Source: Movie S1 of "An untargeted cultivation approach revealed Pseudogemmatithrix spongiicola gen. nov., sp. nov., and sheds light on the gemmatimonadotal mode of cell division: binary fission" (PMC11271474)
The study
The authors isolated two closely related strains of the little-studied bacterial phylum Gemmatimonadota from a freshwater sponge and studied their growth and cell division. Earlier work on related species, based on still images, reported spherical appendages at the cell poles and interpreted them as buds.

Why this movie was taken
To follow living cells over a long period, since still images cannot show what individual cells and any spherical structures do over time. Wild-type rod-shaped cells of Strain 318T, untreated, lie on a 1% agarose cushion made with limnic M3 growth medium under a sealed cover slip. Single panel, phase contrast, 100x objective with 2x magnification lens; cells look dark on a blue background. There is no stain or fluorescent marker, so colour reports nothing. One image every 40 min; the printed clock (hours:minutes) runs from 00:00 to 53:20. Images were stabilised. Scale bar 2 µm.

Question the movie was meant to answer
How do individual cells change in number and shape over time, and if spherical structures are present, where do they come from and what becomes of them?

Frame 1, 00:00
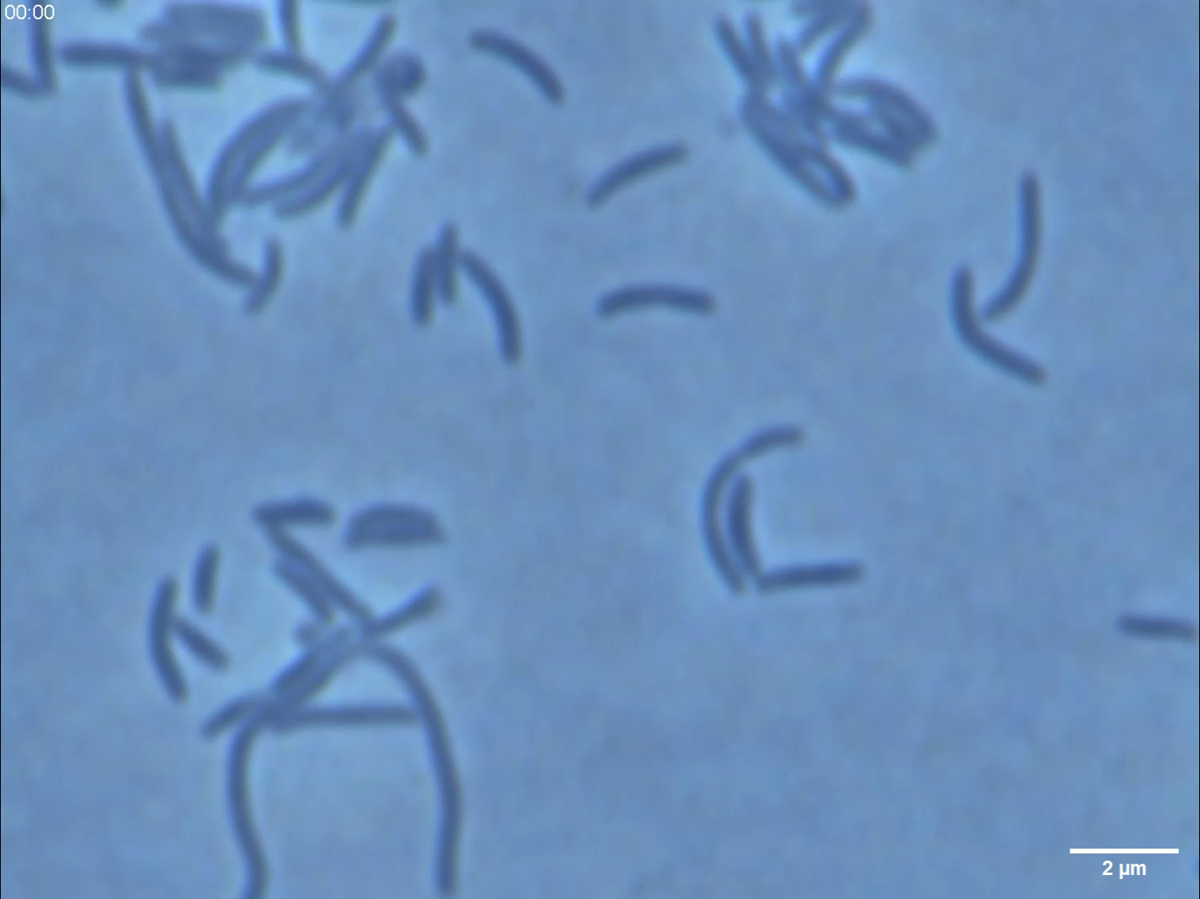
Strain 318T grows here as slender, mostly curved rods, each enclosed by an envelope whose peptidoglycan wall sets the rod's width and bend. In most well-studied rod-shaped bacteria, a cell elongates by inserting new wall, then an FtsZ ring directs a septum near midcell and two similar daughters separate. Budding would look different: a small outgrowth would enlarge from a mother cell, usually at a pole, and become a cell itself. Cultured Gemmatimonadota are described as dividing by binary fission, with budding morphology in most of them (PMC8779627), but a sphere seen in a still could equally be a membrane bleb, a rounding cell or the remnant of a dying one. Following single cells on nutrient agarose can separate these, since a true bud must go on to make a growing rod.

At the start the population is overwhelmingly rod-shaped. Single cells are about 2 µm long and 0.4 µm wide, dense and evenly dark, which suggests intact cytoplasm. A few much longer cells probably have elongated without separating, though unresolved septa could make them chains. Rods meeting end to end at an angle may be recent sisters, or simply neighbours. Nearly all visible poles are smooth, but one rod at the edge of the upper-left cluster already carries a dark polar sphere about 0.8 µm wide, twice the rod's width. This is exactly the kind of body that a still cannot interpret. Growth and viability cannot be judged yet.

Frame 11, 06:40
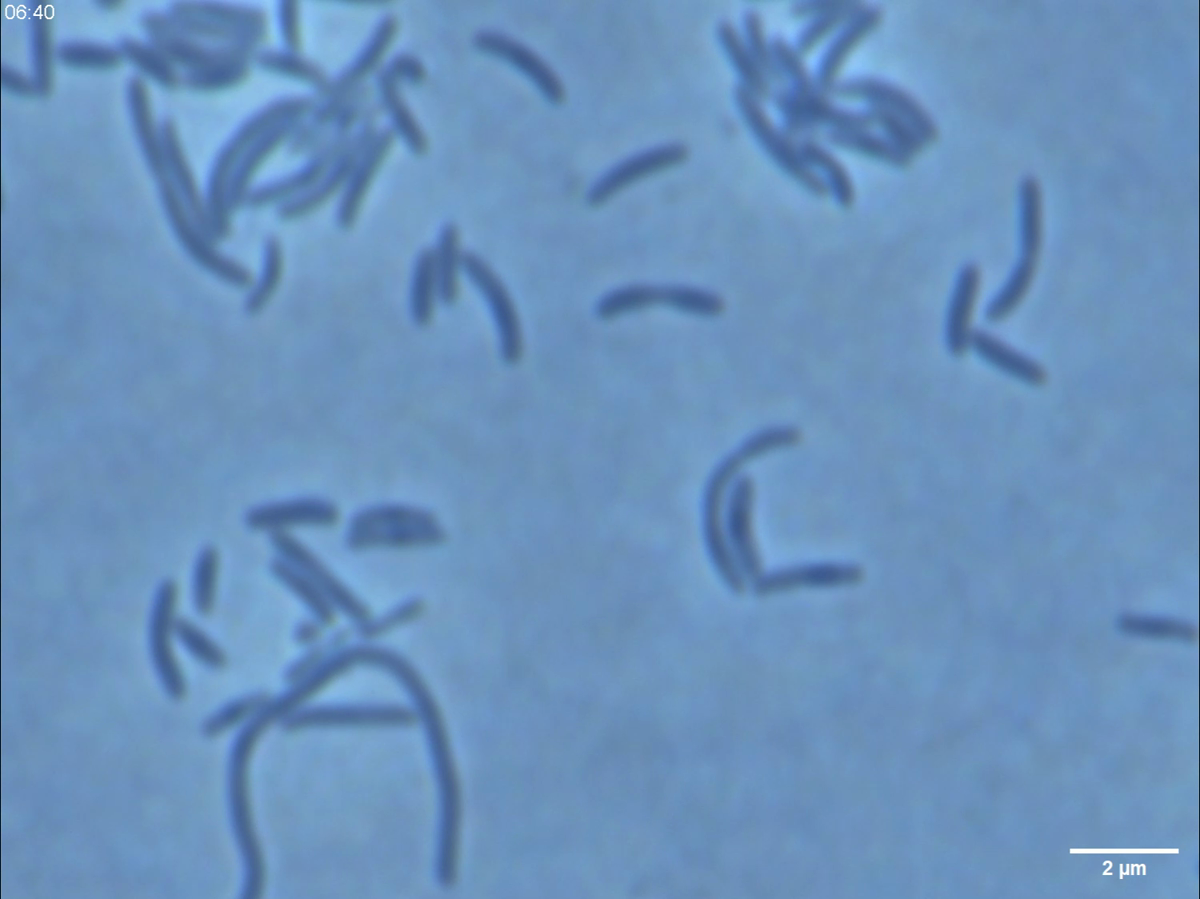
Strain 318T is alive and dividing by splitting rods near the middle. The bent rod beside the right-hand pair stays continuous for hours, sharpens into a kink at its bend by about 05:20, and by 06:00 is two separate rods of similar length, roughly 1.5 µm each. The slow kink probably marks septum completion, with the final envelope link then giving way and letting the daughters pivot apart.

A second, isolated rod lengthens by less than a tenth and narrows at midcell, so its envelope is probably being drawn inward by an FtsZ-type machinery, which is not visible here. Growth is slow and uneven: several neighbours barely change, and the long filament shows no clear constriction, perhaps because its division is delayed or blocked.

The polar sphere present at the start does not become a cell. It is intact at 00:40, but by 01:20 its dark interior has gone and a thin hook is left on the end of the same rod, which then stays unchanged. The sphere probably burst and emptied, with the hook as collapsed envelope, although a change of tilt in this crowded spot is harder to exclude. No other sphere forms.

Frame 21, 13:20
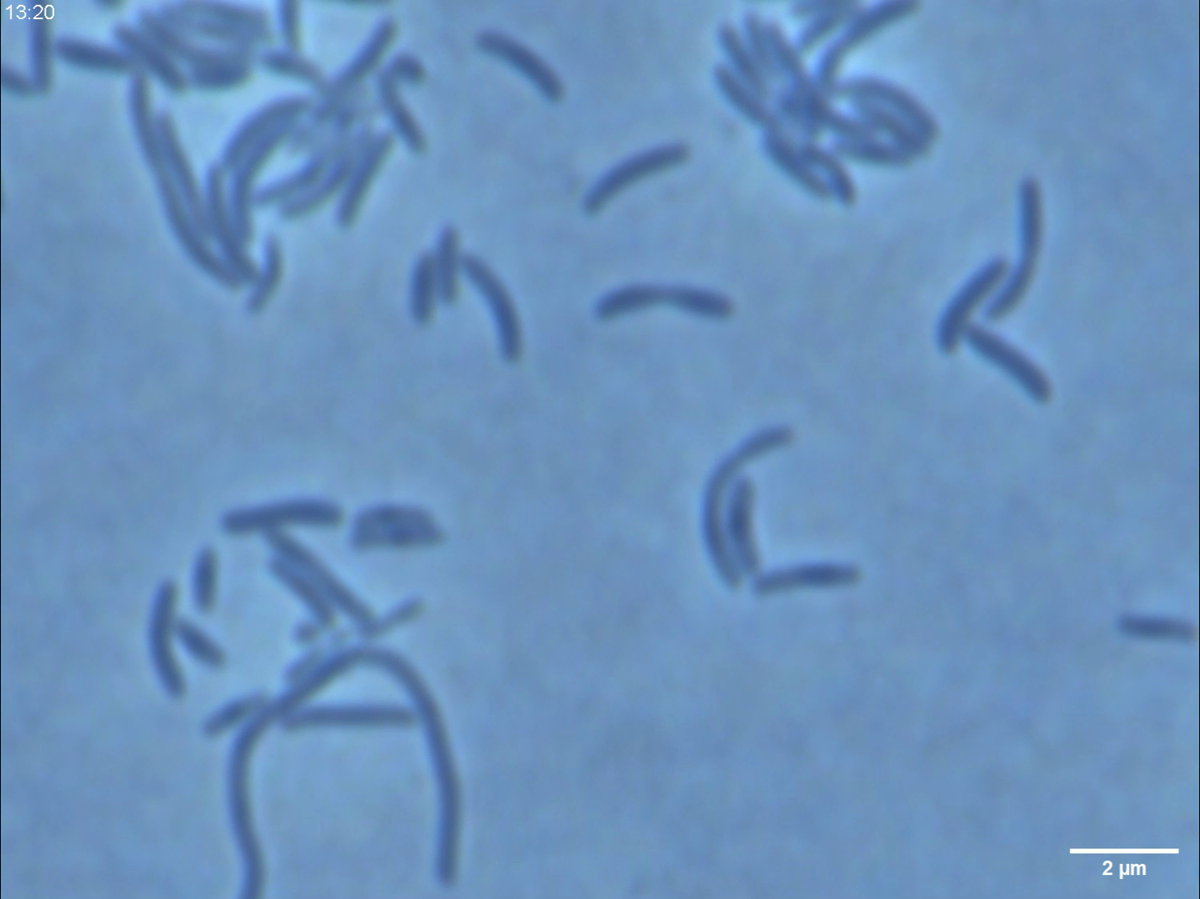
Both daughters of the earlier split are now growing, so that division produced two living rods. Each lengthens steadily by roughly a fifth to a quarter, and one swings aside, probably pushed by its own extension against its neighbours. The rod at the top of the lower-left group gains nearly a third. Neither the daughters nor this rod visibly widens, so new wall is probably being inserted along the sides, though unlabelled cells cannot show where. At this pace, doubling would take most of a day.

At the edge of the upper-right cluster, one long rod becomes two, separated by a gap near its middle. In the upper-left cluster, rods slide past one another and a gap opens along one by about 11:20, probably another division, although overlap makes this less certain.

The isolated constricted rod extends slightly but stays joined, so septation can last many hours. The filament and several short rods barely change and may be dormant or dead. No sphere forms or grows into a cell.

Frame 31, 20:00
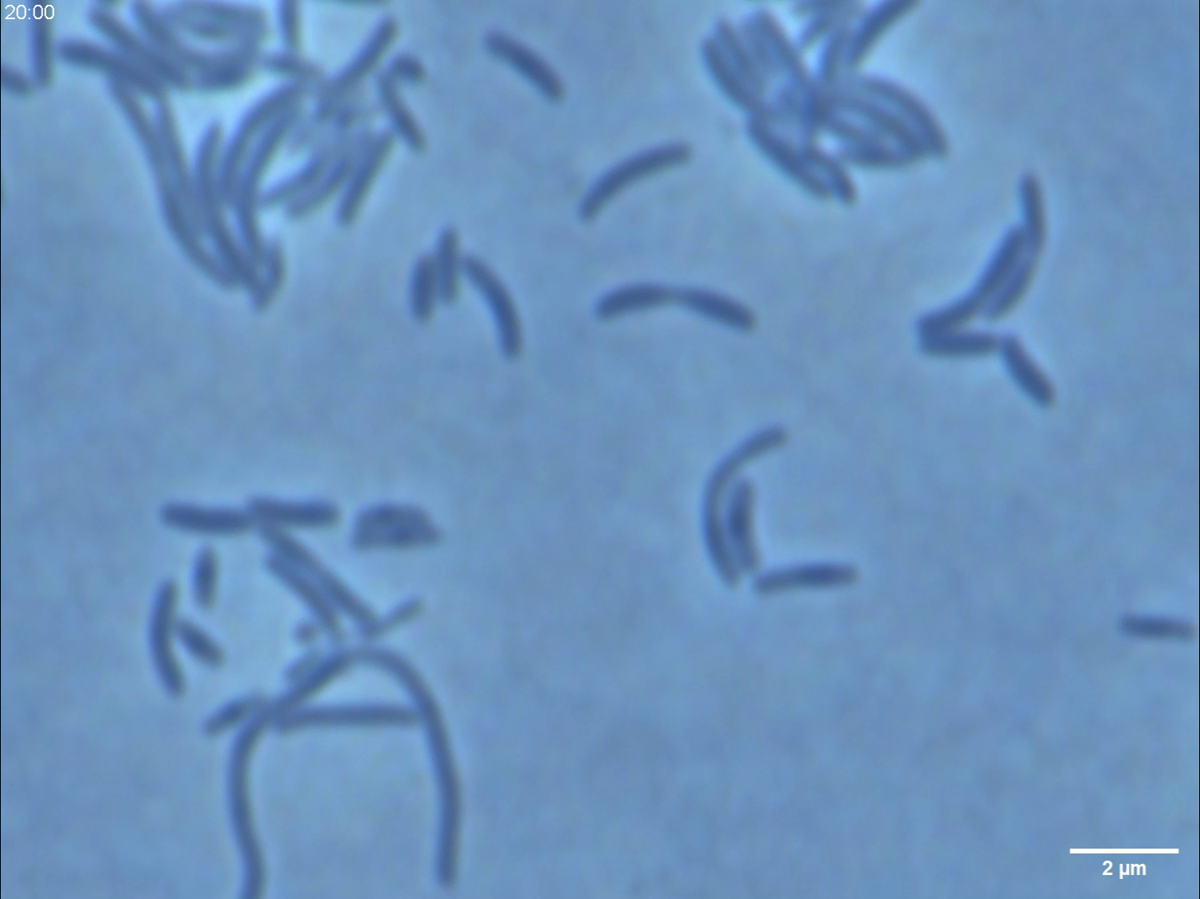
Strain 318T has now completed a second generation by binary fission. In the right-hand group, the lower daughter of the earlier split grows from about 2.0 to 2.7 µm, kinks near midcell by 18:00 and is two rods of similar length by 20:00. About 13–14 h separate the two divisions. Growth is quickening: the isolated constricted rod gains about a quarter in area during this interval, compared with about a tenth in the interval before. The cells are therefore probably still emerging from a lag after being placed on the agarose. The lower daughter's sister also extends to nearly 3 µm and bends, perhaps nearing division.

The top rod of the lower-left group gains about half its length, narrows at midcell by 18:00, then forms two offset, near-equal rods. Such symmetry fits a septum placed at midcell, probably by FtsZ.

The isolated rod bends at its waist but stays joined: growth continues while separation lags. The filament and several short rods remain inactive. A tiny round body among the lower-left rods neither enlarges nor becomes a cell, giving no support for budding.

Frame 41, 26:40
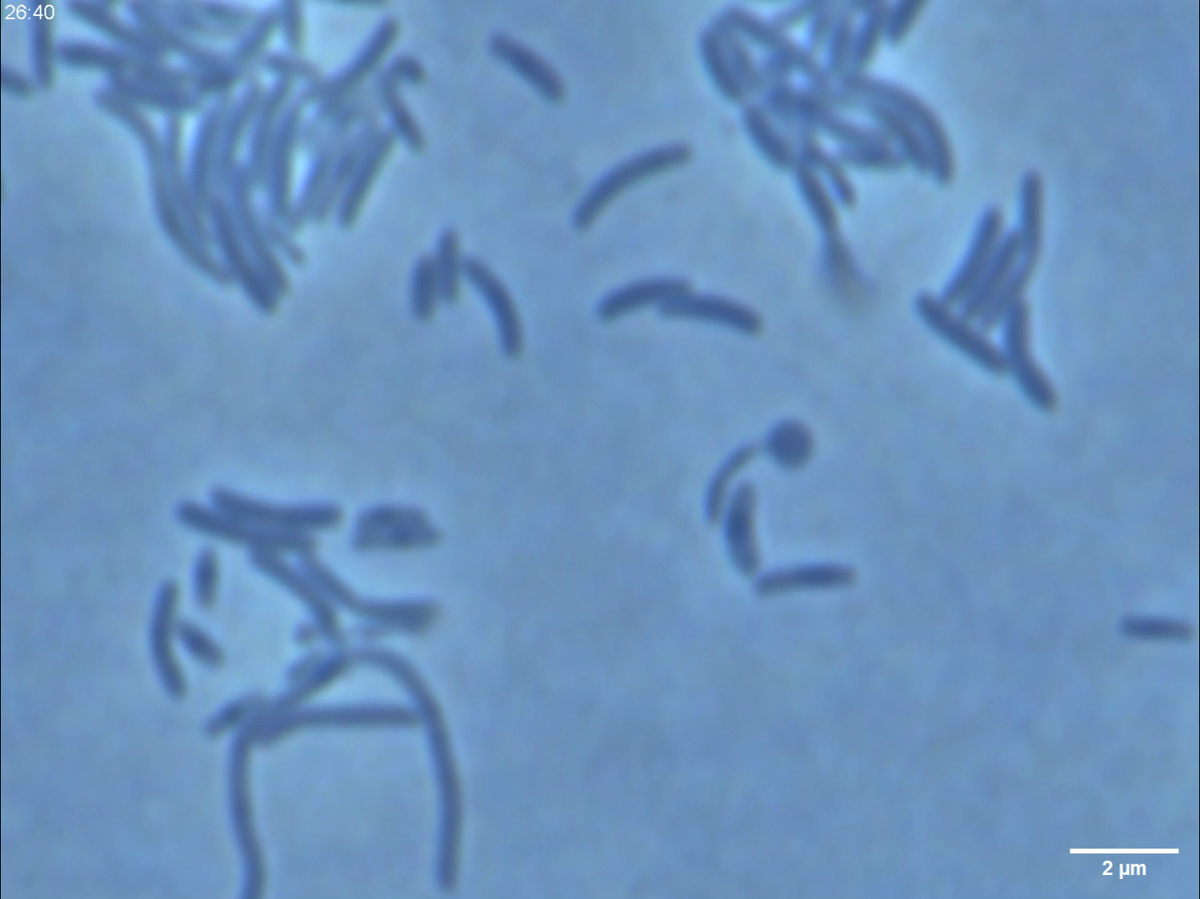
A rod of Strain 318T has abruptly turned into a sphere with a short tail. The long curved rod beside two shorter cells, paler than them and hardly growing, keeps smooth poles to 26:00. By 26:40, one image later, one pole carries a dark sphere about 0.8 µm wide, while the visible rod has shrunk from roughly 3.5 to 1.7 µm. The sphere alone would hold most of the original rod's volume, so existing cytoplasm has probably moved into it, not new material. That would fit local failure of the peptidoglycan wall, with turgor driving a membrane-bound bulge; a bud would have grown slowly while the mother kept its length. Its fate will test this.

Division meanwhile continues. In the right-hand group, the remaining sister splits by 21:20, as expected. The isolated constricted rod finally separates by about 23:20, and its daughters slide past each other. A rod extending from the upper-right cluster ends in a diffuse smear from 26:00, perhaps leaked contents or a tip lifted out of focus.

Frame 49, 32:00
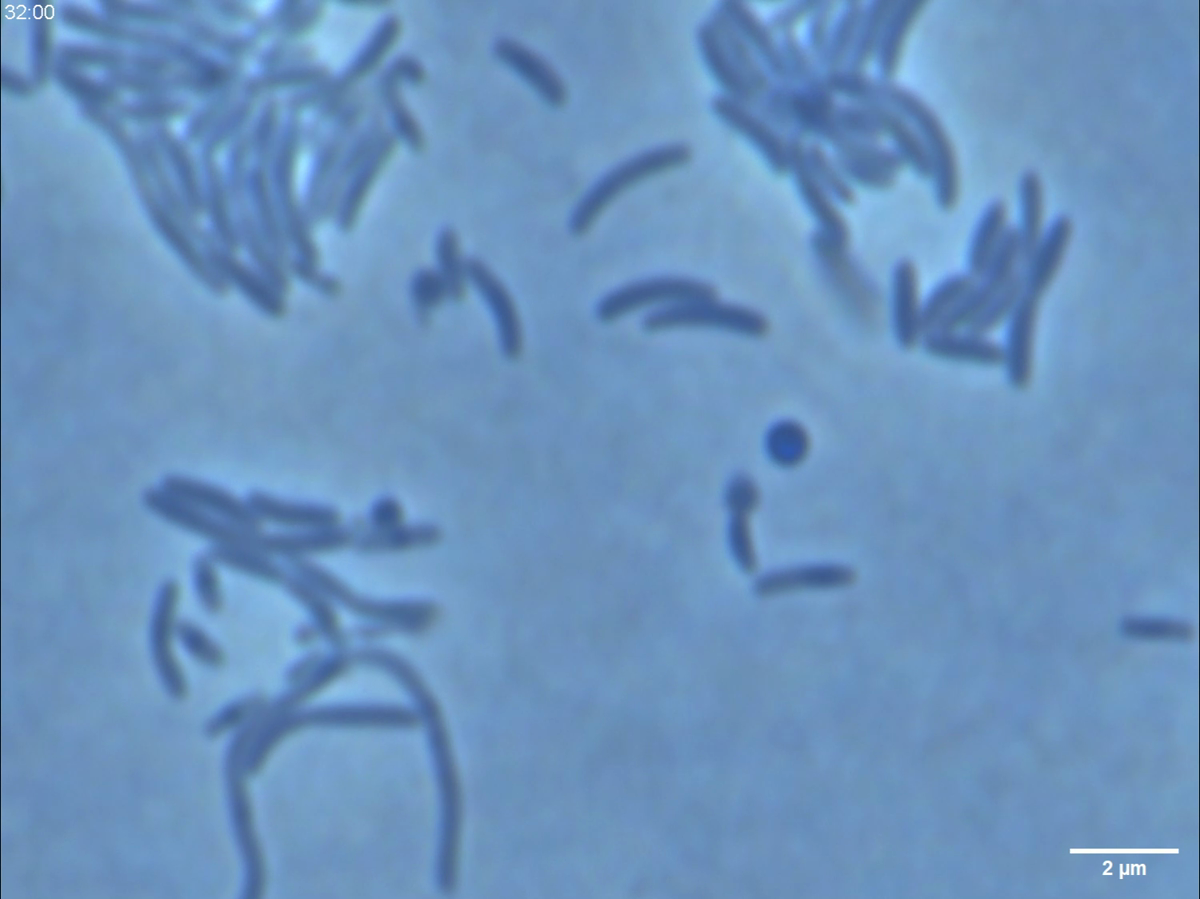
Several rods of Strain 318T now turn into spheres, each at its parent rod's expense. The first sphere swells and pales to about 30:00, then its tail shortens to a stub by 30:40 and is gone by 31:20. As the tail goes, the sphere becomes much darker and compacts to about 0.8 µm. The stepwise shortening and the darkening together suggest that the remaining cytoplasm was drawn in, and make breakage or lysis of the tail less likely. A budding mother would have persisted, so this supports rounding up into a spheroplast-like body.

Two more appear by 27:20. A short inactive rod in the three-cell cluster beside the upper-left group rounds up, and in the lower-left group the upper of two stacked inactive rods collapses into a sphere resting on the other. By 32:00 the rod below the first sphere has one at its pole. These cells had grown little, so failing wall maintenance is likely but nothing here reports the wall.

Healthy rods keep dividing: in the right-hand group, the base rod bends, splits near midcell between 30:00 and 31:20, and its daughters pivot apart. The smear earlier suspected as leakage persists without dispersing, so an out-of-focus tip is likelier.

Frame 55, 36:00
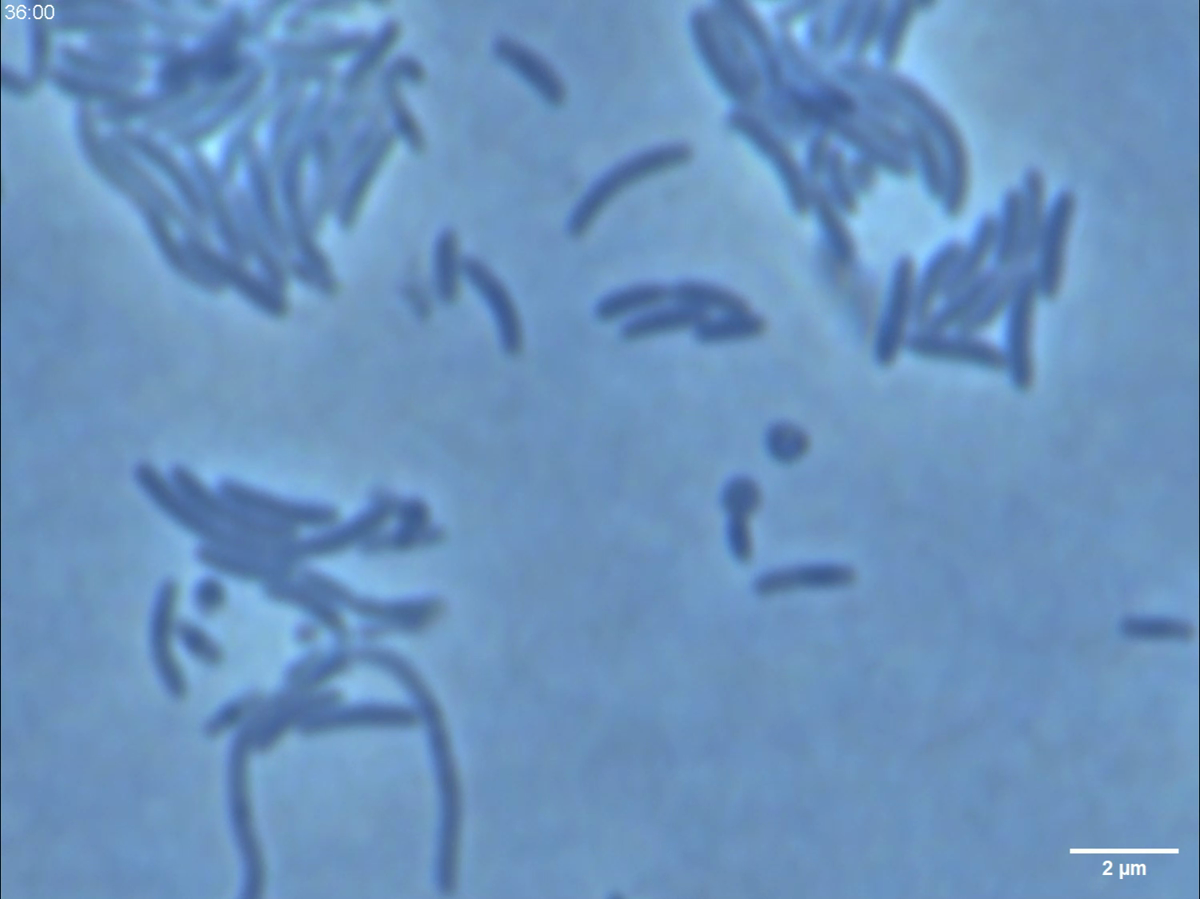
Spheres of Strain 318T meet different fates, and none makes a rod. The sphere in the three-cell cluster beside the upper-left group vanishes between 32:00 and 32:40, leaving only a faint residue, so its membrane probably burst and released the cytoplasm. The first sphere instead shrinks slightly and loses about a third of its total contrast by 33:20, then holds steady. Phase contrast reports density, so some contents have probably leaked out, yet it remains as dense as an intact rod and has not lysed.

New spheres keep forming from existing cells. A short inactive rod in the lower-left group rounds up whole by 35:20, and the polar sphere below the first one swells slightly as its rod shortens.

Healthy rods still divide near midcell. The central pair, sisters that separated around 23:20, lengthen, and by 35:20 both split, giving four short rods. Their roughly 12 h interval shows that the long-delayed septation did not cripple the daughters. Dark overlap in the upper-left cluster suggests crowded rods are beginning to stack.

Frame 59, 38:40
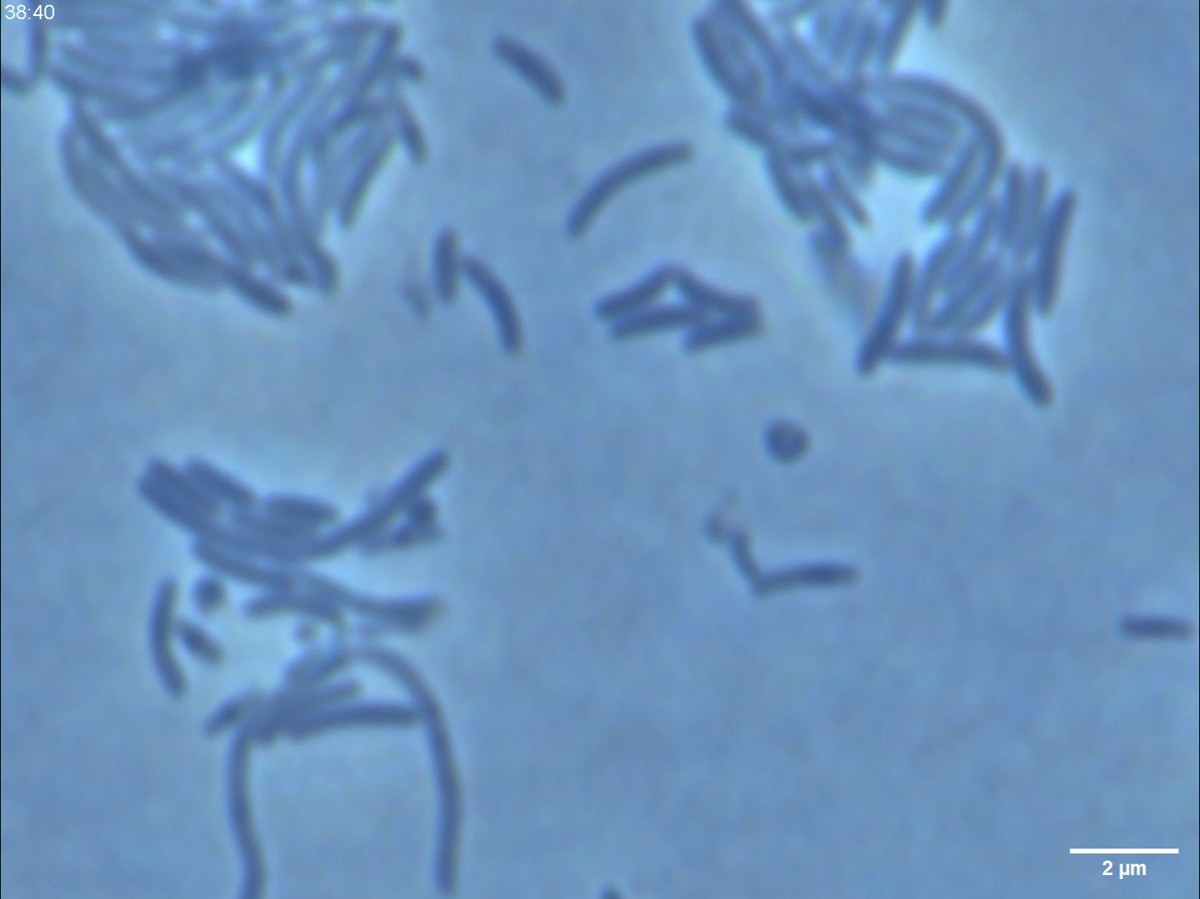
A second sphere of Strain 318T collapses in this stretch without producing a rod, which argues further against budding. The cell with the polar sphere shifts abruptly by 37:20 and its swollen end briefly elongates and pales, then is compact again at 38:00. By 38:40 that end has collapsed to faint, curled fragments, while a slim rod remnant persists against the neighbouring rod. A membrane with little wall support probably burst under turgor, and the tail may survive because its peptidoglycan still holds its shape. The remnant, a thin tail ending in a curl, resembles the hook left when the sphere seen at the start disappeared, so that one probably burst too. The first sphere hardly changes.

Healthy rods still divide near midcell. The central sisters' daughters hinge apart at their new poles, confirming both splits. In the right-hand group, the outer rod reaches outward and kinks by 37:20, probably as its septum finishes. Growth brings this group against the upper-right cluster, whose edge rods bow, probably under mutual pushing.

